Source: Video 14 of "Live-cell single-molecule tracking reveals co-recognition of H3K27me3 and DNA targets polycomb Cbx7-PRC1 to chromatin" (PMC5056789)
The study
The authors track single molecules of the five Cbx proteins (Cbx2, 4, 6, 7, 8; subunits of Polycomb complex PRC1) in living mouse embryonic stem cells, to measure how they move and bind chromatin. They compare wild-type cells with cells lacking components of PRC2, the enzyme complex that places the histone mark H3K27me3.

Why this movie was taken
It is the Cbx2 example in Ezh2 knockout cells; Ezh2 is the catalytic subunit of PRC2. The cells stably express HaloTag-Cbx2 at basal level (no doxycycline), sparsely labelled with the HaloTag ligand of the dye JF549. Each spot is meant to be a single labelled molecule; green is a display colour. Single panel, inclined (HILO) illumination, 30 ms exposures with no dark interval (the "fractional" type of recording). Printed clock 0 to 14970 ms, 500 frames. Scale bar 2 µm. The nucleus is not outlined.

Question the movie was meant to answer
How do individual Cbx2 molecules move in cells without Ezh2, and what share of them is stationary, slowly moving or fast?

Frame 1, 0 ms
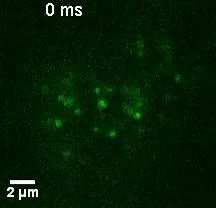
HaloTag-Cbx2 works in these mouse embryonic stem cells as a chromatin-binding subunit of PRC1, the Polycomb complex that helps keep developmental genes silent. In the classical model, PRC2 methylates H3K27 and the Cbx chromodomain docks PRC1 on that mark. Cbx2 also carries an AT-hook and positively charged stretches that can contact DNA and nucleosomes directly. Here the cell lacks Ezh2, the main PRC2 methyltransferase, so H3K27me3 should be strongly reduced, although the related enzyme Ezh1 can leave some. The experiment asks how much Cbx2 still binds when its mark is depleted, and how the rest moves while searching.

At the start, roughly ten labelled Cbx2 molecules or small groups appear as compact spots scattered across about 10 µm, plausibly one nucleus. A freely diffusing nuclear protein would typically travel several hundred nanometres in a 30 ms exposure and smear, so the sharpest spots are probably molecules held on chromatin or moving slowly with it. The dim hazes between them could be fast molecules, molecules above or below focus, or several close together; the brightest spots may also contain more than one dye. One exposure cannot separate stationary from slow molecules; that needs their positions over the following frames.

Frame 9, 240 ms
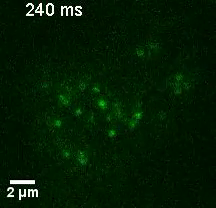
At least six Cbx2 spots now look chromatin-held: the brightest central one and several around it keep their positions to within about a spot width for the full 240 ms. Even a slow diffuser (about 0.5 µm²/s) would typically drift roughly 0.7 µm in that time, so these are tethered or moving only with chromatin. Some Cbx2 therefore still binds with Ezh2 gone, whether through residual Ezh1-made H3K27me3, DNA or nucleosome contacts, or PRC1 partners; the movie cannot say which.

Other molecules are searching. Just above the central spot, one of a pair moves about 0.3 µm toward its neighbour by 90 ms, lingers until 180 ms and is no longer distinct at 210 ms. A haze beside the rightmost held molecule clears by 90 ms, and a spot appears there at 150 ms, but it lies 0.9 to 1.1 µm away until 180 ms and about 0.7 µm away at 210 ms, a shift of about 0.6 µm between two exposures. It is therefore probably a slow mover near that chromatin, or two successive visitors, rather than a fresh binder. Disappearance could equally mean unbinding, leaving focus or dye blinking, and 240 ms sets only a lower limit on binding time.

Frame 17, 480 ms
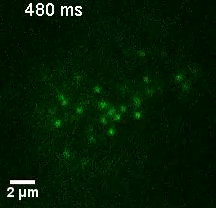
Cbx2 binding and searching are now visible side by side. About eight molecules, including the central spot and those around it, have stayed within roughly a spot width since 240 ms, so several binding events probably last at least half a second without Ezh2. The central spot elongates at 270 ms and drops by about a third in brightness by 330 ms, suggesting that it held two labelled molecules and one left or bleached.

Between the central and right-hand held molecules, a looser group appears from 330 ms and shifts by a few tenths of a micrometre between views while staying compact. These are probably slow Cbx2 molecules, perhaps making brief, repeated chromatin contacts, although crowding makes individual identities uncertain. At the lower edge, a signal that was compact only in the single exposure at 240 ms is haze again at 270 ms; with haze on both sides in time, it is more likely mobile Cbx2 passing through focus than a bound molecule letting go.

The spot that hovered beside the right-hand molecule is gone by 270 ms, so it stayed near that chromatin for only about 0.1 s, unless its dye bleached.

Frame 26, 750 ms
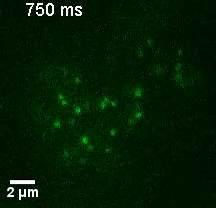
Cbx2 now shows a spread of residence times on chromatin in the Ezh2-lacking cell. About seven molecules, including the central one, the left-hand pair and the right-hand one, still hold their places. Some of these sites have been occupied since early in the movie, so their binding may last about 0.75 s, unless one molecule replaced another.

The crowd between the central and right-hand molecules disperses. One member just below centre stays put from 480 to 600 ms and is gone by 660 ms, while another lingers nearby until 660 ms; both suggest short binding, though bleaching would look similar. New stops appear too: one above the right-hand molecule from 600 ms, and a dimmer one beside it from 660 ms.

A slow mover is clearer: a compact spot above the central molecule drifts leftward about 1 µm between 540 and 660 ms, then vanishes. If it is one molecule, it is probably searching. Fast molecules remain undersampled, because they blur.

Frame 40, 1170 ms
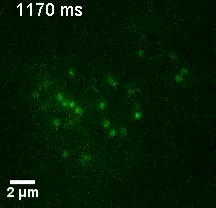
Chromatin holds a core set of Cbx2 molecules while others bind and leave around it. About eight positions stay within a spot width from 750 to 1170 ms, including the left-hand pair, its two nearest neighbours and the right-hand molecule, so some binding without Ezh2 probably outlasts 1 s. Midway between these groups, the signal is elongated or diffuse until 900 ms and compact from 960 ms, so one molecule may have replaced another there.

The stop above the right-hand molecule, seen since 600 ms, fades by 1170 ms: a visit of roughly 0.5 s, unless it bleached. The bright lower molecule and its neighbours also go by 1020 ms.

Other Cbx2 molecules seem to switch between stopping and moving. Toward the far right, one pauses from 900 to 1020 ms, shifts about 0.6 µm by 1110 ms, then vanishes. By 1110 ms a probable new binder fills the gap in the left-hand row and remains at 1170 ms.

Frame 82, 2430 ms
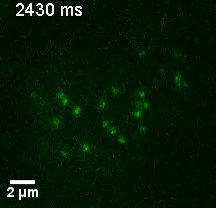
Chromatin continues to hold a stable set of Cbx2 molecules without Ezh2. About ten sites remain occupied from 1170 to 2430 ms, including the left-hand pair, the central and right-hand molecules and two sites just below centre. Most have been occupied in essentially every 30 ms exposure since the movie began, so several binding events probably last at least 2.4 s; a replacement would have to happen within about one exposure to go unnoticed. The upper of the two sites below centre is new: its molecule arrives at 1170 ms and then does not leave its place, a clear new binding event.

Exchange goes on around this set. The newcomer in the left-hand row keeps its place only from 1110 to 1200 ms, so it was a visit of about 0.1 s. At the lower end of the row below centre, the molecule seen at 1170 ms is lost after 1200 ms; at 1590 ms another settles about 0.9 µm away and stays through 2430 ms, a second probable binding event. The far-right site broadens and brightens at 1800 and 2010 ms, as if a second Cbx2 briefly joined. By 2430 ms three distinct molecules surround the right-hand one; whether they are bound or passing is unclear.

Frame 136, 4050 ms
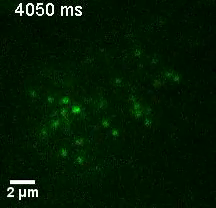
Chromatin keeps about ten sites occupied by Cbx2 at the end of these 1.6 s, but the left-hand pair loses a member: the upper one, held since the first frame, is last seen at 2580 ms, a stay of at least 2.6 s ended by unbinding or bleaching. Its partner, the right-hand molecule and the lower site below centre have been occupied essentially without a break since the start, so some binding without Ezh2 probably exceeds 4 s.

Shorter binding continues around them. The lowest member of the row below centre holds from 1590 to 3180 ms in every exposure and then vanishes, a stay of 1.6 s unless it bleached. Near the lower edge, a new molecule settles by 2970 ms and stays close to 4050 ms, blurring briefly at 3780 ms. One beside the left-hand row appears only around 2970 ms.

A second molecule beside the far-right site is seen at 3240 ms, missing at 3510 ms and back at almost the same place from 3780 ms, suggesting rebinding or dye blinking. The central signal dims and broadens gradually but stays put, as expected of a held molecule drifting out of focus rather than unbinding. From 3960 ms one left-hand site brightens sharply, as if another Cbx2 joined.

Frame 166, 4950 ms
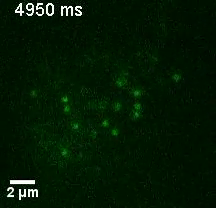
Chromatin keeps holding Cbx2 at about ten places without Ezh2, including the pair below centre and the far-right molecule, but the left-hand group that was bound from the start begins to break up while new molecules land elsewhere. The left-hand site that brightened stays bright to 4260 ms; its signal then lies about 0.5 µm away by 4320 ms and disperses by 4500 ms. The extra Cbx2 was thus a brief visitor, but the resident, held for about 4.3 s, was lost as well. A lower-left molecule held since the first frame is last seen at 4890 ms. Unbinding or bleaching could end both.

Two new binding events balance these losses. A molecule settles above the right-hand pair at about 4410 ms, and another stops between the left-hand group and the pair below centre at about 4710 ms; both keep their places to 4950 ms. The far-right site's companion shifts about 0.5 µm away by 4200 ms and is gone by 4500 ms.

One of the two lower-edge molecules is gone by 4800 ms, when a streak about 1.5 µm long lies nearby: perhaps fast Cbx2 caught moving within one exposure, or closely spaced molecules.

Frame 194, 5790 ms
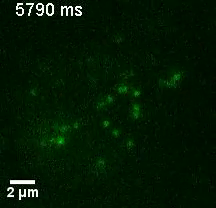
Chromatin still holds Cbx2 at about eight sites without Ezh2, including the pair below centre, the right-hand pair with its upper neighbour and the far-right molecule, but two long-occupied sites empty. The remaining lower-edge molecule is last seen at 5160 ms, and the upper left-hand molecule at 5430 ms, each after more than 5 s at one place; a brightening of the latter around 5190 to 5310 ms suggests a second Cbx2 overlapped it. Both end abruptly, which fits unbinding or bleaching better than a slow drift out of focus.

One Cbx2 at lower right may pause, move and pause again: a spot holds from 5460 to 5520 ms, and from 5610 ms one lies about 0.8 µm away and stays there to 5790 ms. The second is only about half as bright, so it may be a different molecule. At lower left, haze at 5640 ms precedes a bright compact spot at 5790 ms, perhaps mobile molecules stopping, though one view cannot show binding.

Around the far-right site, companions come and go from 5370 ms, as earlier. That chromatin may offer several nearby binding sites, but other held sites also gain passing neighbours, so chance crossings fit too.

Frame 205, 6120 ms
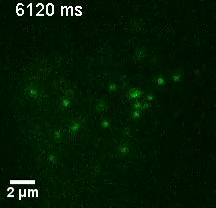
Chromatin keeps hold of several Cbx2 molecules without Ezh2, but the set is turning over. The far-left and far-right molecules, the upper one of the pair below centre and the right-hand pair stay in place throughout. The pair's lower member ends its stay: this site carried a spot in every exposure from the first frame to 6090 ms and is empty at 6120 ms, so one molecule was probably bound for about 6.1 s before it unbound or bleached.

The molecule that appeared at lower right around 5610 ms lasts until about 6000 ms, so that visit was only about 0.4 s unless its dye failed. The bright lower-left signal was not a binding event, having left its position by 5850 ms; a spot about 1.1 µm away then holds until 6000 ms.

Between 5940 and 6000 ms, a molecule above the right-hand pair apparently moves about 0.5 µm to join its neighbour, and the two remain close to 6120 ms. Perhaps Cbx2 is sampling neighbouring chromatin, though an exchange of molecules is possible. The far-right site loses its close companions by 6060 ms, consistent with brief encounters.

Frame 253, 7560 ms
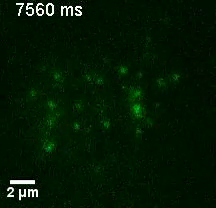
Chromatin keeps holding Cbx2 at about eight places through these 1.4 s, including the far-left molecule, two sites between it and the right-hand group, the right-hand pair with its upper neighbour, and two at the far right. The rest turn over so thoroughly that by 7080 ms little besides this core stands out, so the stable and mobile fractions separate unusually clearly.

One Cbx2 below the right-hand pair is probably a short binder, holding in every exposure from about 6480 to 7260 ms and gone by 7320 ms, a stay of roughly 0.8 s. Extra molecules crowd around one lower-left site from about 7260 to 7380 ms, a passing encounter. The right-hand pair is about 0.7 µm apart; its lower member, there since the start, dims and broadens slowly, so it is probably leaving focus. By 7560 ms a brighter signal fills the gap between the two, most simply an added Cbx2. The dim central molecule fades almost to background in the same gradual way.

Several new spots by 7560 ms show that unbleached Cbx2 still enters focus or dyes recover, so bleaching alone need not explain the sparser view at 7080 ms.

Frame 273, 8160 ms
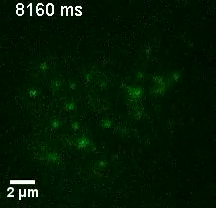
Chromatin keeps a small core of Cbx2 in place without Ezh2 while slower and briefer molecules redistribute around it. The far-left and far-right molecules and the two sites between the left and right groups hold their positions for all 600 ms, as does the upper neighbour of the right-hand pair. The pair itself ends. Its brightening is over by 7620 ms, so that was a short-lived extra Cbx2 rather than lasting compaction of the chromatin, and passing molecules then stretch the signal into a bar. The upper member holds its place to 7920 ms and is gone by 7980 ms, after more than 5 s at this site, by unbinding or bleaching. What remains at 8070 ms is a broad, faint disc at the lower member's place, which suggests a molecule still held there but out of focus.

Other sites empty: a left-hand molecule holds loosely to 7860 ms and is gone by 7950 ms, and one below the pair stays only from about 7770 to 7950 ms.

Near the leftmost of the two middle core sites, a compact molecule shifts outward about 1.1 µm between 7950 and 8160 ms. If it is one molecule, it is probably in the slow, searching class. The bright spot below it at 8160 ms is too recent to call bound.

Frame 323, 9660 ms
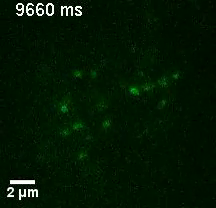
Chromatin keeps a smaller core of Cbx2 without Ezh2: the two middle sites, the upper neighbour of the former right-hand pair, the far-right molecule and its inward neighbour stay occupied throughout these 1.5 s. The left side loses its anchor, though. The far-left molecule is last seen at 9360 ms and is gone at 9390 ms; its site has been occupied since about 1560 ms, dimly at first, so this binding lasted close to 8 s if it was one molecule, and it ended abruptly by unbinding or bleaching. A dimmer one above it fades after 8400 ms.

The right-hand pair's own site does not refill. Its faint out-of-focus signal is lost after about 8500 ms, and only passing molecules appear nearby between 9150 and 9450 ms, shifting by several tenths of a micrometre. The signal that is broad until 9150 ms and compact by 9660 ms belongs to the upper neighbour, which has stayed bound all along.

The bright lower spot at 8160 ms was not lasting binding: it spreads into haze by 8400 ms and is gone by 8670 ms. By contrast, an upper molecule between the left and right groups stays put from about 8700 to 9660 ms, a probable new binder. A bright left-hand arrival at 9660 ms cannot yet be classified.

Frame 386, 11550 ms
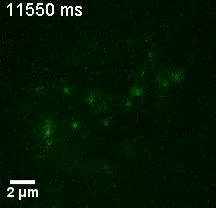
Chromatin still holds Cbx2 at five main places without Ezh2: the two middle sites, the right-hand site and the two far-right ones. The left middle site has been occupied since about 4710 ms, the right-hand one since 4410 ms and the right middle one since 1170 ms, almost without a missed exposure, so binding may last 7 to 10 s unless molecules swap within an exposure or two. The right middle site loses about half its brightness within 60 ms at about 10800 ms, without moving. So abrupt a step fits the loss of one of two labelled molecules there, by bleaching or unbinding, better than a drift in focus.

Shorter binding fills in around them. The left-hand arrival of 9660 ms keeps its place only to 9960 ms; spots then lie 0.3 to 0.5 µm away until about 10350 ms, and by 10620 ms there is only haze, so it was a stop of about 0.3 s followed by slow local movement or replacement. The upper binder, present since about 8700 ms, remains to 11340 ms, a stay of about 2.6 s.

Searching molecules also cross the left side. A lower-left cluster appears only at 10920 ms, and a compact spot at 11220 ms is an elongated signal nearly 2 µm long by 11550 ms: either Cbx2 moving during the exposure or several neighbours.

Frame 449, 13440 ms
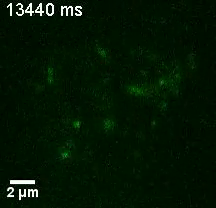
Chromatin keeps Cbx2 at the two middle sites without Ezh2. The left one has been occupied since about 4710 ms and the right one since 1170 ms, so binding could approach 9 and 12 s if no molecule was replaced. The right one stays dim to 12810 ms, then is brighter and broader from 13140 ms, so its molecule may have shifted in focus or been joined by a second Cbx2, perhaps the bright one about 1.5 µm away at 12810 ms.

The right side loosens. The far-right outer site, occupied essentially without a break since the first frame, is compact to 12480 ms and drops abruptly to about half its brightness by 12540 ms, giving way to several spots and haze while its inner neighbour persists nearby. That ends about 12.5 s at one place, the longest occupancy yet, whether held by one molecule or by quick replacements. The right-hand site holds to 13140 ms and is a bar over 1 µm long at 13440 ms: either release or a passing molecule.

The elongated left signal of 11550 ms is gone by 11880 ms, which favours mobile Cbx2. An upper-left molecule, nearly fixed at 12810 and 13140 ms, is displaced and stretched at 13440 ms, perhaps leaving a brief stop. Several left-hand neighbours at 12810 ms disperse by 13140 ms, consistent with searching.

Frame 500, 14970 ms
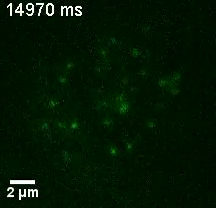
Chromatin still holds Cbx2 at both middle sites when the recording ends. The left one has been occupied since about 4710 ms and the right one since 1170 ms, so binding without Ezh2 may reach 10 and 14 s if no molecule was exchanged. The left one gains a neighbour from about 13740 ms, a probable new binder that moves slowly from about 0.6 to 1.1 µm away and is dimmer at the end, perhaps carried by its own stretch of chromatin. The right one has stayed dim since 13680 ms, so its brightening was temporary. An upper and a small lower-right molecule also stay nearly in place throughout.

The right-hand site stays occupied to 14490 ms, about 10 s in all, so the earlier bar was probably a passing molecule rather than release. A central molecule stops from about 14160 to 14850 ms. Below, successive spots lie 1 to 1.5 µm apart, perhaps one slow searcher.

The movie therefore shows stable, brief and mobile Cbx2 coexisting without Ezh2. The held set is about half its starting size, while short-lived spots are nearly as frequent as before, as bleaching of molecules that stay in the light would produce. Their shares need tracking across many cells, because fast molecules blur, and a wild-type comparison is needed to judge how much binding was lost.

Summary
Cbx2 is the PRC1 subunit that docks Polycomb repression onto chromatin, classically by reading H3K27me3, although it also contacts DNA and nucleosomes directly. In this Ezh2-lacking stem cell, some Cbx2 still binds, and for long: about nine sites hold a spot from the first frames to at least 2.4 s, one is occupied in every exposure from 0 to 6090 ms, and the far-right site stays occupied for about 12.5 s. Shorter visitors stay 0.1 to 2.6 s around them. Others shift about 1 µm (540–660 ms, 7950–8160 ms), probably searching slowly, while hazes and streaks may include faster molecules.

The held set turns over and shrinks. Most of the molecules bound at the start are lost between 2.6 and 6.1 s, usually abruptly, while new ones land at 1170, 1590, 4410 and 4710 ms, three of them for 10 s or more. Spots held for at least 0.3 s fall from about 12 per frame in the first 3 s to between 6 and 7 in the last 3 s, whereas briefer ones fall only from about 6 to 5, as expected if molecules that stay in the light bleach and mobile ones are replenished. Slow dimming and broadening at a few sites looks like focus instead. In other Ezh2-knockout stem cells, Ezh1 keeps more than 70% of H3K27me3-marked sites and preserves PRC1 recruitment [PMC6459869], so residual mark could sustain the binding, as could DNA contacts or PRC1 partners.

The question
The movie answers partly. It shows held Cbx2 clearly: about 70% of detected spots belong to places held for 150 ms or more. That is not the bound share, because blur hides fast molecules and crowding can link different ones. It shows slow movement less securely, as displaced compact spots at 540–660 and 7950–8160 ms that may not be single molecules. Fast movement is only suggested, by hazes (0 ms), a streak (4800 ms) and an elongated signal that soon disappears (11550 ms). The same count in one cell each gives about 90% for histone H2A, 70% for Cbx2 without Eed and 50% for wild-type Cbx2, but labelling density and brightness differ, so this does not rank the genotypes. How much binding Ezh2 loss removed needs tracks from many cells. In other work, removing PRC2 activity modestly reduced how often canonical PRC1 binds but not how stably [PMC7873255], which would fit the long stays here.

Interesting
1. Held sites often gain passing neighbours. The far-right site does (1800–2010, 3240–4200, 5370–6060 ms), but so do others: in the first 6 s a short-lived spot lies within about 1 µm in 34% of frames there, 36% at the lower site below centre, and more still at the left middle site. Local recapture of Cbx2 in Polycomb-rich chromatin is possible; confidence is low, since blinking and chance crossings fit. Test by co-imaging Ring1b and comparing visit rates with randomised positions.

2. The left and right middle sites stay occupied for about 10 and 14 s. This could be an unusually stable Cbx2 class, or repeated exchange at one site; the right one halves its brightness in one step at about 10800 ms, so it may have held two labelled molecules. A wild-type Cbx2 movie also holds a spot for about 9 s, so such stays need not be special to Ezh2 loss. In the H2A movie nearly all spots are gone within about 11 s, so bleaching must be measured. Confidence is high for occupancy but low for one molecule. Test with dark intervals and a histone control, then with chromodomain and AT-hook mutants.

3. Some Cbx2 seems to pause, move 0.6–0.8 µm and pause again (840–1110, 5460–6000 ms), perhaps linking search to brief chromatin sampling. Confidence is low because molecules may have been swapped; in the second case brightness also changes. Test with sparser labelling and tracking models that allow state switching.

